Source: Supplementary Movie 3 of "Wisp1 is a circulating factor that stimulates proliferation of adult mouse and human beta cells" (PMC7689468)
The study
The authors ask whether factors in the blood of young mice affect the proliferation of adult pancreatic beta cells. They transplant islets from 20-week-old C57BL6/J mice into the anterior chamber of the eye of young (postnatal day 16) or adult (20-week-old) C57BL6/J recipients and compare the grafts.

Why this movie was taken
Recipient age might alter how grafts become vascularized, which could confound the comparison. This movie shows a graft in a recipient of the postnatal day 16 group, imaged live under anaesthesia by confocal microscopy. Green: CFDA SE, a cell tracer loaded into the islets before imaging (the supplement calls this channel insulin). Red: rhodamine-dextran, given to show blood vessels. Single panel; scale bar 100 µm. No clock is printed. The methods describe optical sections every 300 nm to reconstruct the whole islet, so successive frames may be depth steps rather than time points; this is not certain, as the supplement says only 'consecutive frames'. The time after transplantation is not stated for this movie.

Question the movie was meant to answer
Is there dextran-labelled vasculature in or around the grafted islet, and how is it distributed relative to the green islet cells?

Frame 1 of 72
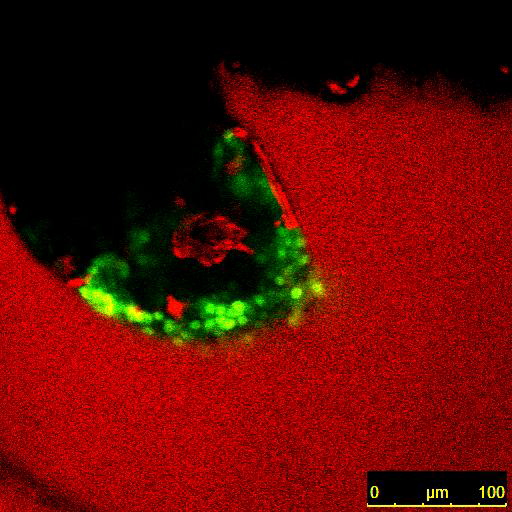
An islet is a compact ball of endocrine cells, mostly insulin-secreting beta cells, normally threaded by fenestrated capillaries that deliver glucose and carry hormone away. Isolation cuts this blood supply. In the anterior chamber, bathed in aqueous humour, a graft must reconnect to the host circulation, as other work shows islets do from iris vessels over days to weeks, with surviving donor endothelium contributing. The question here is whether this graft in a young recipient has vessels, and where.

The graft already has dextran-positive structures at its edge and inside it. A straight, roughly 70 µm strand runs along one flank, probably a surface vessel cut lengthwise, while a convoluted, ring-like profile about 55 µm across lies in the core, possibly a looping capillary; trapped dextran remains an alternative. CFDA-labelled cells form a bright rim, with a dim core that probably reflects poor dye penetration or signal loss with depth. CFDA reports esterase-active cells at loading, so it does not identify beta cells specifically.

Dextran also fills the space outside, probably aqueous humour reached by leakage, so signal alone does not prove a vessel. The graft largely excludes it, suggesting a coherent tissue boundary. One section cannot show flow or connection to the host.

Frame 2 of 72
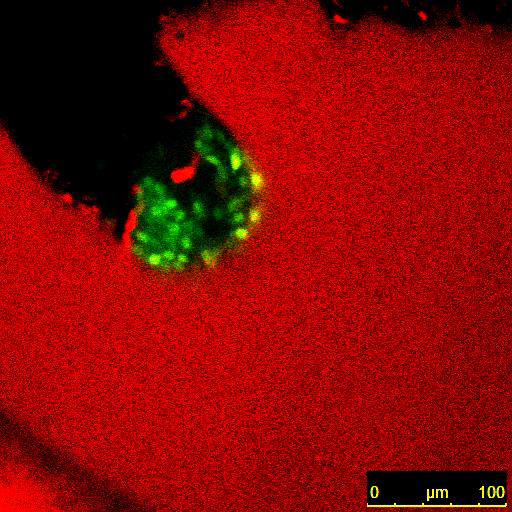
The graft did not visibly remodel here; it is simply cut at a very different depth. Its CFDA-labelled profile falls from roughly 190 to 100 µm across and shifts together with the surrounding tissue boundaries, a change far larger than a single 300 nm step. Another supplementary movie shows the same graft and contains the opening image well inside its series, so these two frames were probably not acquired as neighbours.

In this plane, CFDA-labelled cells fill much of the interior instead of mainly the rim. That fits a cut nearer the islet's cap, through outer cells that took up tracer well, and supports poor dye penetration as the reason for the dim core.

Dextran again marks an interior structure, now a compact body with a thin tail, about 25 µm overall, lying in a gap between labelled cell groups. It could be a vessel cut obliquely, though a dextran pocket remains possible. A roughly 40 µm strand borders the flank where the graft meets dark tissue, probably pigmented iris, whose margin also carries small dextran-positive profiles. This would be a plausible host entry route, but continuity is not shown.

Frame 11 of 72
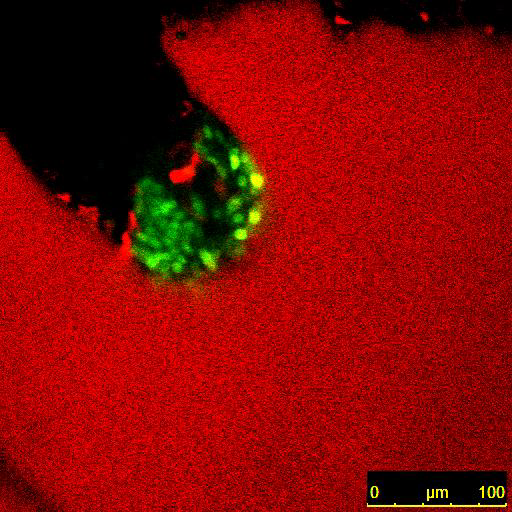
The graft contains a tubular, probably vascular network, and the compact dextran body seen earlier looks like one slice through it. In two separate single frames early in this interval, the body gives way to a looping, branched tube about 10 µm wide and 55 µm in extent, and each time it returns in the very next frame. Smaller excursions follow on alternate frames, then die away. This weakens the trapped-pocket explanation.

The graft's outline broadens and narrows with every excursion, so the tissue is probably being carried through focus by breathing, sampled about once every two frames, or by eye movement; vessels could not grow and regress like this. Between excursions the graft changes only slightly and in one direction, ending with a faint arc of the loop beside the body. That slow drift fits small depth steps underneath the movement.

The tube winds through a gap between CFDA-labelled cell groups, as expected of a capillary supplying neighbouring endocrine cells, though unlabelled cells may fill the gap too. The flank strand also broadens into a branching profile reaching toward the iris margin, strengthening the case for a host entry route. No continuous link to the inner loop is visible, and flow remains untested.

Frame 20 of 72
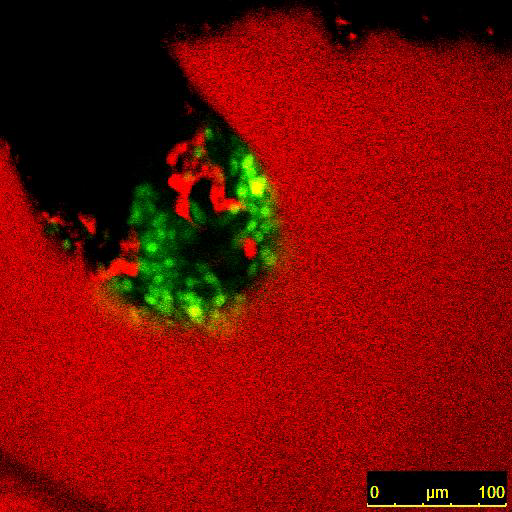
The graft's interior vessels look like a fixed, branching capillary mesh, because the same loops keep reappearing between the same CFDA-labelled cells. Every second frame shows them at another depth, and the excursions grow: the loop opens partly twice, then the whole mesh, an outer ring joined to an inner loop and about 60 µm wide, stands clear in two separate frames. After each one, the compact body and its faint arc return in the next frame. Such regular alternation points to a rhythmic movement such as breathing, not remodelling.

The last frame is a further excursion, to a slightly different plane. One limb, about 10 µm wide, curves beside an elongated labelled cell, and the other reaches the bright outer cells, near a separate dextran profile about 10 by 15 µm. That arrangement would keep exchange distances short for glucose and hormone. Dextran is brighter in these channels than in the surrounding fluid, which favours plasma-filled lumens over clefts flooded by aqueous humour.

Perfusion looks uneven in this plane: much of the dim core lacks dextran. The flank profile still meets the iris margin, but no link to the inner loop is visible.

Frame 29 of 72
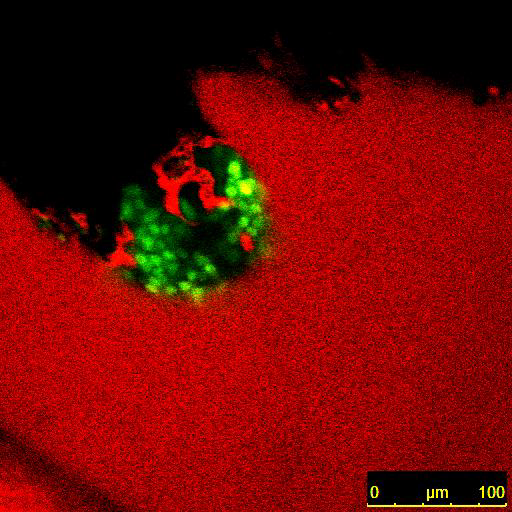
The graft's joined capillary mesh now comes steadily into the plane, as in native islets, where branching capillaries run between endocrine cells. Early in this interval the section still swings between a broad graft profile and a smaller one on alternate frames. The two views then nearly coincide before the alternation resumes with the opposite frames deeper, as expected if breathing drifts in and out of step with imaging. The frames between excursions also advance: the compact body gradually gives way to the inner loop and limbs. That supports slow depth stepping through a standing network, which reaches about 60 µm across in the last frame, rather than new sprouting.

Its inner loop curves around a dim, elongated CFDA-labelled cell. A second ring joins it on the side facing the dark, probable iris tissue, and an arc follows the graft margin there. This offers another possible host entry route besides the flank, although no vessel is seen crossing.

The supply appears lopsided: dextran gathers near this attached side, while the labelled cells opposite have few profiles. Few labelled cells surround the outer ring, so it may lie in host stroma or among unlabelled graft cells. Faint dextran within that ring could be out-of-focus vessel or leakage through fenestrations.

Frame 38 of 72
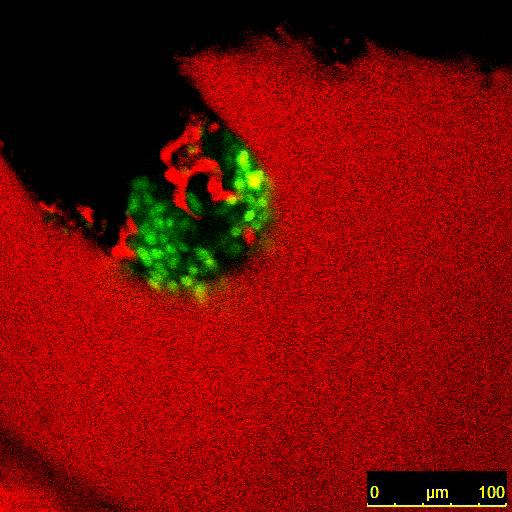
The graft's capillary bed extends into the dim core, so the interior is better supplied than I judged: the lopsided pattern and the dextran-free core belonged partly to the shallower planes. Two excursions, each lasting one frame, reveal it. As the graft's profile broadens, the attached-side mesh fragments and a partial ring about 45 to 55 µm across appears in the core. It takes in the isolated profile beside the bright outer cells, which now looks like one slice through this deeper loop.

The mesh is intact in the frame before and the frame after each excursion, around the same elongated CFDA-labelled cell, which excludes growth or regression. A third, weaker excursion keeps the whole mesh and shows only a faint trace of the core loop. The loop and mesh therefore stand at different depths at the same time.

Faint CFDA-labelled spots now lie within the outer ring, making it more likely that this ring runs among graft cells than in host stroma alone. Some channels have small dark flecks, possibly red cells excluding dextran from plasma, although noise could look similar. The two loops are probably connected, but neither that link nor a host feeding vessel is shown.

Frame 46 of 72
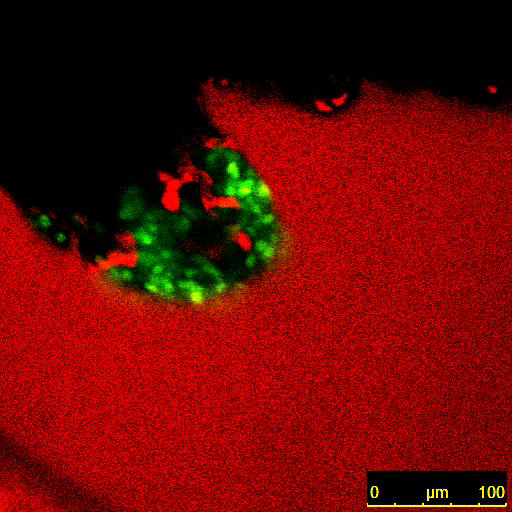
The graft's vessels did not visibly remodel. The joined mesh stays recognisable through most of this interval while the graft outline alternates between broader and narrower, less each time, until successive frames match. It then breaks up abruptly at the end as the graft and iris margin shift together, which points to a new, deeper excursion. One limb still ends among the bright CFDA-labelled outer cells, and faint dextran in the core fits partial return of the deeper loop.

While the mesh stays in view, dark flecks and cross-bars in the curved limb keep recurring with changing patterns. They vary more from frame to frame than the dimmer labelled fluid beside the graft, so noise alone does not explain them. That strengthens my suggestion of red cells passing through dextran-filled plasma, although small depth shifts could contribute.

Separate dextran profiles lie inside a dark bulge of the probable iris margin, likely host vessels, while the flank strand reaches about 25 µm into the graft's edge. A few CFDA-labelled cells sit beyond it along the iris, possibly graft cells spread on the host surface or an out-of-plane graft extension. Both host and graft appear vascularized at this junction, but their connection remains unproven.

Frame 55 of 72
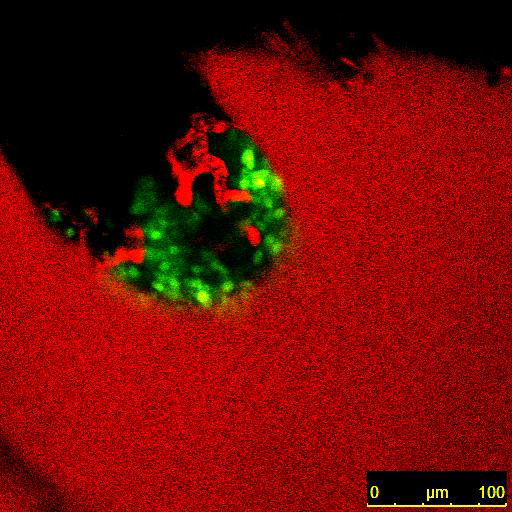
The graft's capillary mesh is stable, although it is in view only in every other frame. Each time it returns with the same branches around the same CFDA-labelled cells; in the four frames between, it is fragmented or almost absent. Vessels cannot regress and rebuild like that. Graft and iris margin shift together each time, so a rhythmic movement, probably breathing, pulls another plane into focus. The successive returns are close but not identical, with slight, one-way changes, which agrees with slow focal stepping beneath the movement.

The deepest of these excursions shows the core loop as a nearly complete ring about 50 µm across, with only a small remnant of the mesh's wide lobe. Two intermediate ones show an arc of dextran profiles in the core, running from near the limb beside the bright outer cells into this loop. This strengthens the case that the two are joined, though gaps remain.

Dark flecks in the curved limb still change between the matched mesh frames, about twice as strongly as the signal in neighbouring fluid. That favours passing red cells over noise, while the wide lobe stays evenly filled, partly because its signal saturates. Neither flow nor a host feeding vessel is proven.

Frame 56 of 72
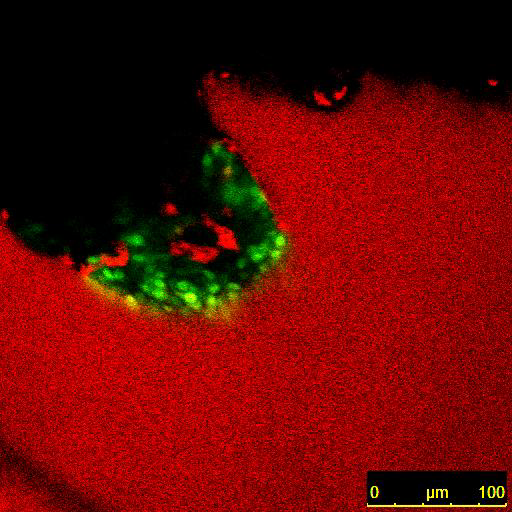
The graft's deeper capillary loop comes into view while the attached-side mesh disappears within a single frame. Vessels cannot dismantle and rebuild that fast, and the graft outline and iris margin change together, so this is another abrupt excursion to a different plane.

Here two thick dextran-filled limbs form a partial ring about 45 µm across, around a core patch about 20 µm wide that lacks both labels. That patch probably holds endocrine cells the tracer did not reach, though it could be non-endocrine tissue. Capillaries therefore serve this depth too, but no link to the mesh is visible in this plane.

The flank strand persists, still running about 30 µm inward between CFDA-labelled cells, so it probably spans several depths, as a feeding or draining vessel might. Its outer end merges with dextran in the fluid, which hides any host connection. Two curved profiles inside the dark iris bulge strengthen the reading of a looping host vessel there.

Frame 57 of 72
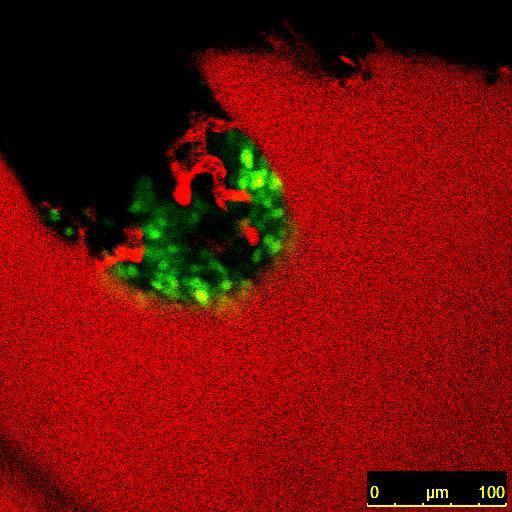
The graft's attached-side capillary mesh is back within one frame, with the same outer ring, inner loop and limb ending among the bright CFDA-labelled outer cells. This completes another excursion and return, so the vessels stayed in place while the section plane moved.

The deeper loop has mostly left focus, leaving a profile about 10 by 14 µm beside the outer cells and a faint dextran patch in the core. Allowing for the graft's shift, these lie roughly where the loop's two thick limbs were, which supports reading the profile as part of one limb extending toward the mesh. A gap still separates it from the nearest mesh limb, so their junction remains inferred.

The flank strand appears again, further evidence that it spans both depths. Host profiles at the iris margin now have a different shape, as expected of a winding vessel cut elsewhere. Dark flecks in the curved limb remain compatible with red cells, but flow and host connection are still unproven.

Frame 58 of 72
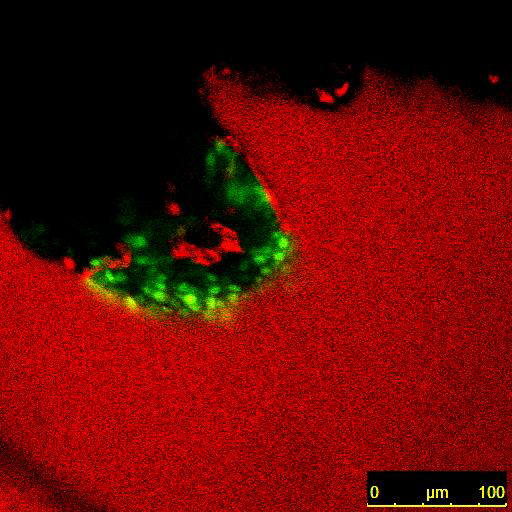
The deeper capillary loop is back in one frame, and the attached-side mesh is nearly gone, so the graft has again been cut at another depth rather than remodelled. The loop is about 50 µm across, its two limbs almost meeting around the unlabelled core patch. After allowing for the graft's shift, one limb ends where the isolated profile beside the outer cells lay, which supports that profile being part of the loop.

The mesh leaves a round dextran profile about 10 µm wide where its wide lobe ended, and a fainter one near its limb beside the outer cells. Both branches therefore probably continue through depth toward the loop, making two candidate links, though neither junction is visible.

A thin dextran strip, brighter than the adjacent fluid, follows the CFDA-labelled cells on the graft's free side for about 30 µm, possibly a surface capillary. Dark flecks also occur in the loop, compatible with red cells. Paired host profiles persist in the iris bulge, but host connection remains unproven.

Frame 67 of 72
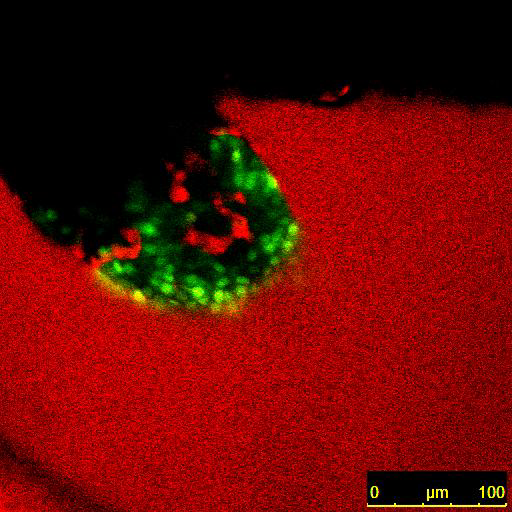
The graft's curved mesh limb and its deeper loop now look like parts of one capillary. In the last, intermediate plane, a narrow dextran-filled channel, about 7 µm wide, runs almost unbroken from the limb's inner end to the loop's thick limb beside the CFDA-labelled outer cells. This is the best evidence yet for the junction I had only inferred, and a joined bed would let plasma pass between the two depths. The wide lobe persists as a separate profile, so its proposed second link remains unsupported.

Before this plane, three single-frame excursions, on alternate frames, each replaced the mesh with the core loop, which closed progressively around the unlabelled core. The later two also exposed a dextran profile about 10 µm across among the bright rim cells, so capillaries probably reach there too. In the middle one, a bright strand lay along much of the graft's free side, probably the surface capillary glimpsed earlier. The mesh returned after each, though its outer ring grew fainter as the core loop strengthened, which fits gradual deepening rather than remodelling.

The inner flank strand remains in the mesh planes but is lost in the two deepest excursions, so it spans a limited depth. Its host connection, and flow, remain unproven.

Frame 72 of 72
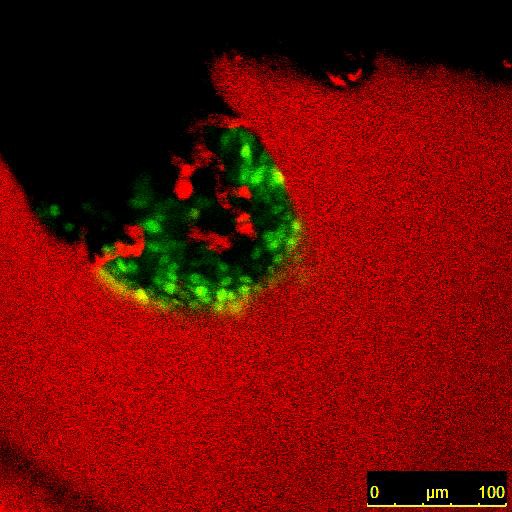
The graft carries a vessel along its surface as well as capillaries within. Two single-frame excursions to a deeper plane expose an 80 µm dextran-filled strand along the free side, running from near the iris junction to the CFDA-labelled outer cells. A thin dark layer separates it from the fluid, as expected of a vessel wall or covering cells. It is probably the strand seen in the opening frame, which another movie of this graft places directly after the present one, as the next excursion in this alternation. It is now the strongest candidate for host entry, though its ends remain unresolved.

At that depth the core loop closes into a flattened ring about 50 µm across, and a separate profile lies among the dim labelled cells nearer the iris. Each time the attached-side mesh then returns, so nothing remodelled. The mesh-to-loop channel is reduced to a faint bridge in the last frame, so that junction stays probable.

The inner flank strand vanishes again during these excursions and returns with the mesh, so it and the surface strand come into view at different depths. The graft therefore has dextran-labelled vessels within and around it, but flow and host connection remain unproven.

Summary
An islet's endocrine cells depend on dense capillaries for glucose sensing and hormone export; isolation cuts that supply, and other work shows grafts on the iris regain it from host vessels and surviving donor endothelium [PMC8104082]. Here the graft already contains a branching, dextran-filled network. Frame 1 shows a surface strand and a core ring. A joined mesh about 60 µm across lies between CFDA-labelled cells; it flashes into view in frames 3, 5, 16 and 18 and is steadier from about frame 29. A deeper core loop appears in frames 33 and 35, then in alternate frames from 50 to 64. Frame 67 suggests a channel joining mesh and loop, reduced to a faint bridge in frame 72.

The vessels vanish and return on alternate frames while graft and iris shift together, and the alternation waxes, wanes and switches between odd and even frames. Frames between excursions change slowly in one direction. The movie therefore probably steps gradually deeper while breathing or eye movement adds excursions; nothing shows growth or regression. Frame 1 is out of place: Supplementary Movie 2 contains the same images as frames 26–72 and places frame 1 directly after them. No clock is shown, so I give only frame numbers. Neither flow nor a continuous host connection was demonstrated.

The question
Partly, with a clear yes on presence: dextran-labelled, probably vascular structures lie within and around this graft. Frames 29 and 57 best show the mesh on the iris-facing side, passing between CFDA-labelled cells; frames 56, 58 and 60 show the core loop; frames 62 and 64 show a profile among the bright rim cells. The surface strand is clearest in frames 1, 62, 69 and 71. Channels are most evident near the iris side and core, with fewer at the bright free rim, though sampling of depth is uneven. One graft cannot show whether recipient age alters vascularization, and Movies 2 and 3 should not be counted as two. CFDA does not specifically mark beta cells, and perfusion remains unproven.

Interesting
Dextran fills the fluid around the graft in every frame. This could mean leakage from iris vessels, inflamed or immature, or from fenestrated graft capillaries; small dextrans are known to leak from islet grafts into aqueous humour [PMC12321391]. Fluid signal also appears, more faintly as displayed, around adult-recipient grafts in Movies 4 and 5, so it is not special to young hosts. Its source is unknown. Timed dextran injections of different sizes, in eyes with and without grafts at both ages, would test this.

Dark flecks in the curved limb change pattern between closely matched planes (frames 39–57), about twice as strongly as signal in neighbouring fluid. They could be red cells moving through labelled plasma. Confidence is moderate: noise alone is unlikely, but small depth shifts could contribute. Fast line scans with labelled red cells would measure flow.

Core areas lacking CFDA signal lie beside dextran-filled loops (frames 56 and 58). They may hold healthy cells the tracer missed, non-endocrine tissue or dying cells; I favour poor tracer access, with low to moderate confidence. Staining the recovered graft for insulin, glucagon, endothelium and cell death would distinguish these, while donor-specific endothelial labelling would show whose vessels supply the core.

